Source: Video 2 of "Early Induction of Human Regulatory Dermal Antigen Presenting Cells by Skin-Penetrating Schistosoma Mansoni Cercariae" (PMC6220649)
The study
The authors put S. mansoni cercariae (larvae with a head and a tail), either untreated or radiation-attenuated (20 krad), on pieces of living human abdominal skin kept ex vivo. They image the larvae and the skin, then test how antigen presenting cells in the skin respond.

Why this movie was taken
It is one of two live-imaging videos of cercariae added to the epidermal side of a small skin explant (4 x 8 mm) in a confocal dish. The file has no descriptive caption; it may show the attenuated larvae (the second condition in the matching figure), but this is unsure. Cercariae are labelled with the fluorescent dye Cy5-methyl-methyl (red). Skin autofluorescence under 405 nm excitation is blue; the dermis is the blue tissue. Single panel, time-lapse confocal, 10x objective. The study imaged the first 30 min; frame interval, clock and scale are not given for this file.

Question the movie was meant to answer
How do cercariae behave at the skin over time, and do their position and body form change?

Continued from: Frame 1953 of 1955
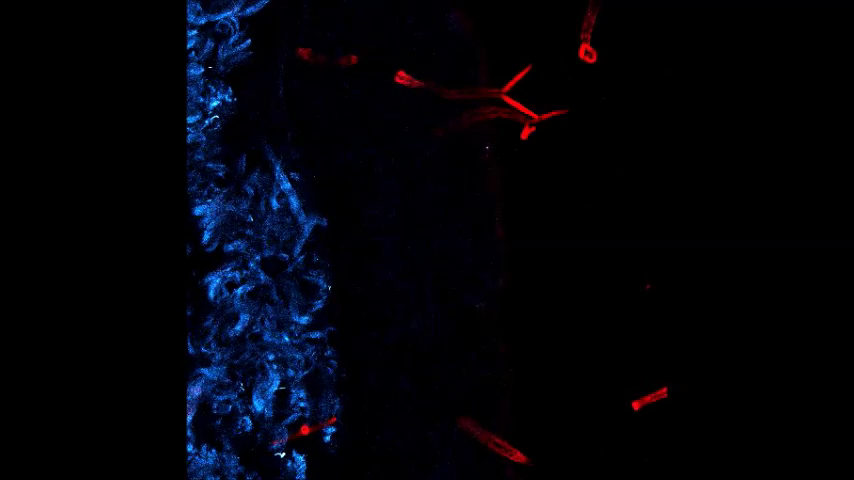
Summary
*S. mansoni* cercariae enter skin with a muscular body; the forked tail supplies swimming thrust. Frame numbers serve as times because the file has no clock. At frame 1, at least four bodies lie at or inside the skin edge, two with hard-beating tails. By frame 77 that pair has lengthened, and through frames 125-369 the larvae extend the front, then haul in the rear, probably by alternating circular and longitudinal muscle. Gland proteases are known to help from other work (PMC2467291) but are not labelled here.

The lower neighbour parts from its tail from about frame 125, and the upper larva probably from 217. The deepest larva of the lower cluster has probably also parted by 177-217, because it moves away from a tail that stays at the surface. The lower neighbour's front stops just short of the dermal border by 369. By 489 it and both lower-cluster bodies have left the optical section. The outer larva's tail follows its body inward, and a tail, probably the same one, overlaps dermal lobes from the 733-977 interval onward. The upper larva slows sharply by 489, then creeps inward until 1953, still short of the dermis. Detached tails keep flexing.

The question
The movie answers the question partly. Position changes clearly: the upper larva's front moves nearly three body lengths inward relative to the skin, mostly before frame 369 (compare 1, 217, 369 and 1953), and its lower neighbour comes within about a fifth of a body length of the dermis by 369. Form also changes clearly: compact ovals become long and narrow, then shorten and lengthen repeatedly (1-257), and at least one larva, probably three, parts from its tail (125-489).

Dermal entry by a body is not shown, because three bodies leave the plane and only a tail's forks overlap dermal lobes, its stem lying in a cleft between them (1221, 1953). Without a confirmed condition, a control or a clock, the movie cannot give true speeds or any effect of irradiation.

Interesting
1. A tail can enter with its body. The outer larva's tail glides inward at 369-489, and a tail, probably the same one, later overlaps dermal lobes. Tails might therefore deliver antigen to skin immune cells. I am fairly sure of the entry, less sure of its depth or identity. Z-stacks with separate body and tail labels, then staining for antigen presenting cells, would test this.

2. Separated tails stay contractile to frame 1953 but gain little ground, suggesting tail muscle works without the body's nerve centres. I am confident of the movement, though an unseen link is possible for the upper tail, which moved inward at 733-977 while the gap to its body shrank. Calcium imaging of surgically removed tails would test autonomy.

3. Progress slows deeper in the skin: the upper larva advances roughly seven times less per frame after 489 than before, and its neighbour stops and bends along the dermal border. In the study's other live video, also without a stated condition, one body likewise stops at the dermal edge, and in human skin fixed after 30-120 minutes about 90% of invaded larvae were still in the epidermis (PMC2467291). Tissue resistance, depleted gland secretions, irradiation or movement out of plane could explain it. The slowing is clear only if frame intervals are constant; the skin's own drift slows by a similar factor, so a change of interval is not excluded. Three-dimensional tracking of untreated and irradiated larvae, with protease inhibitors and basement membrane labels, would separate these.

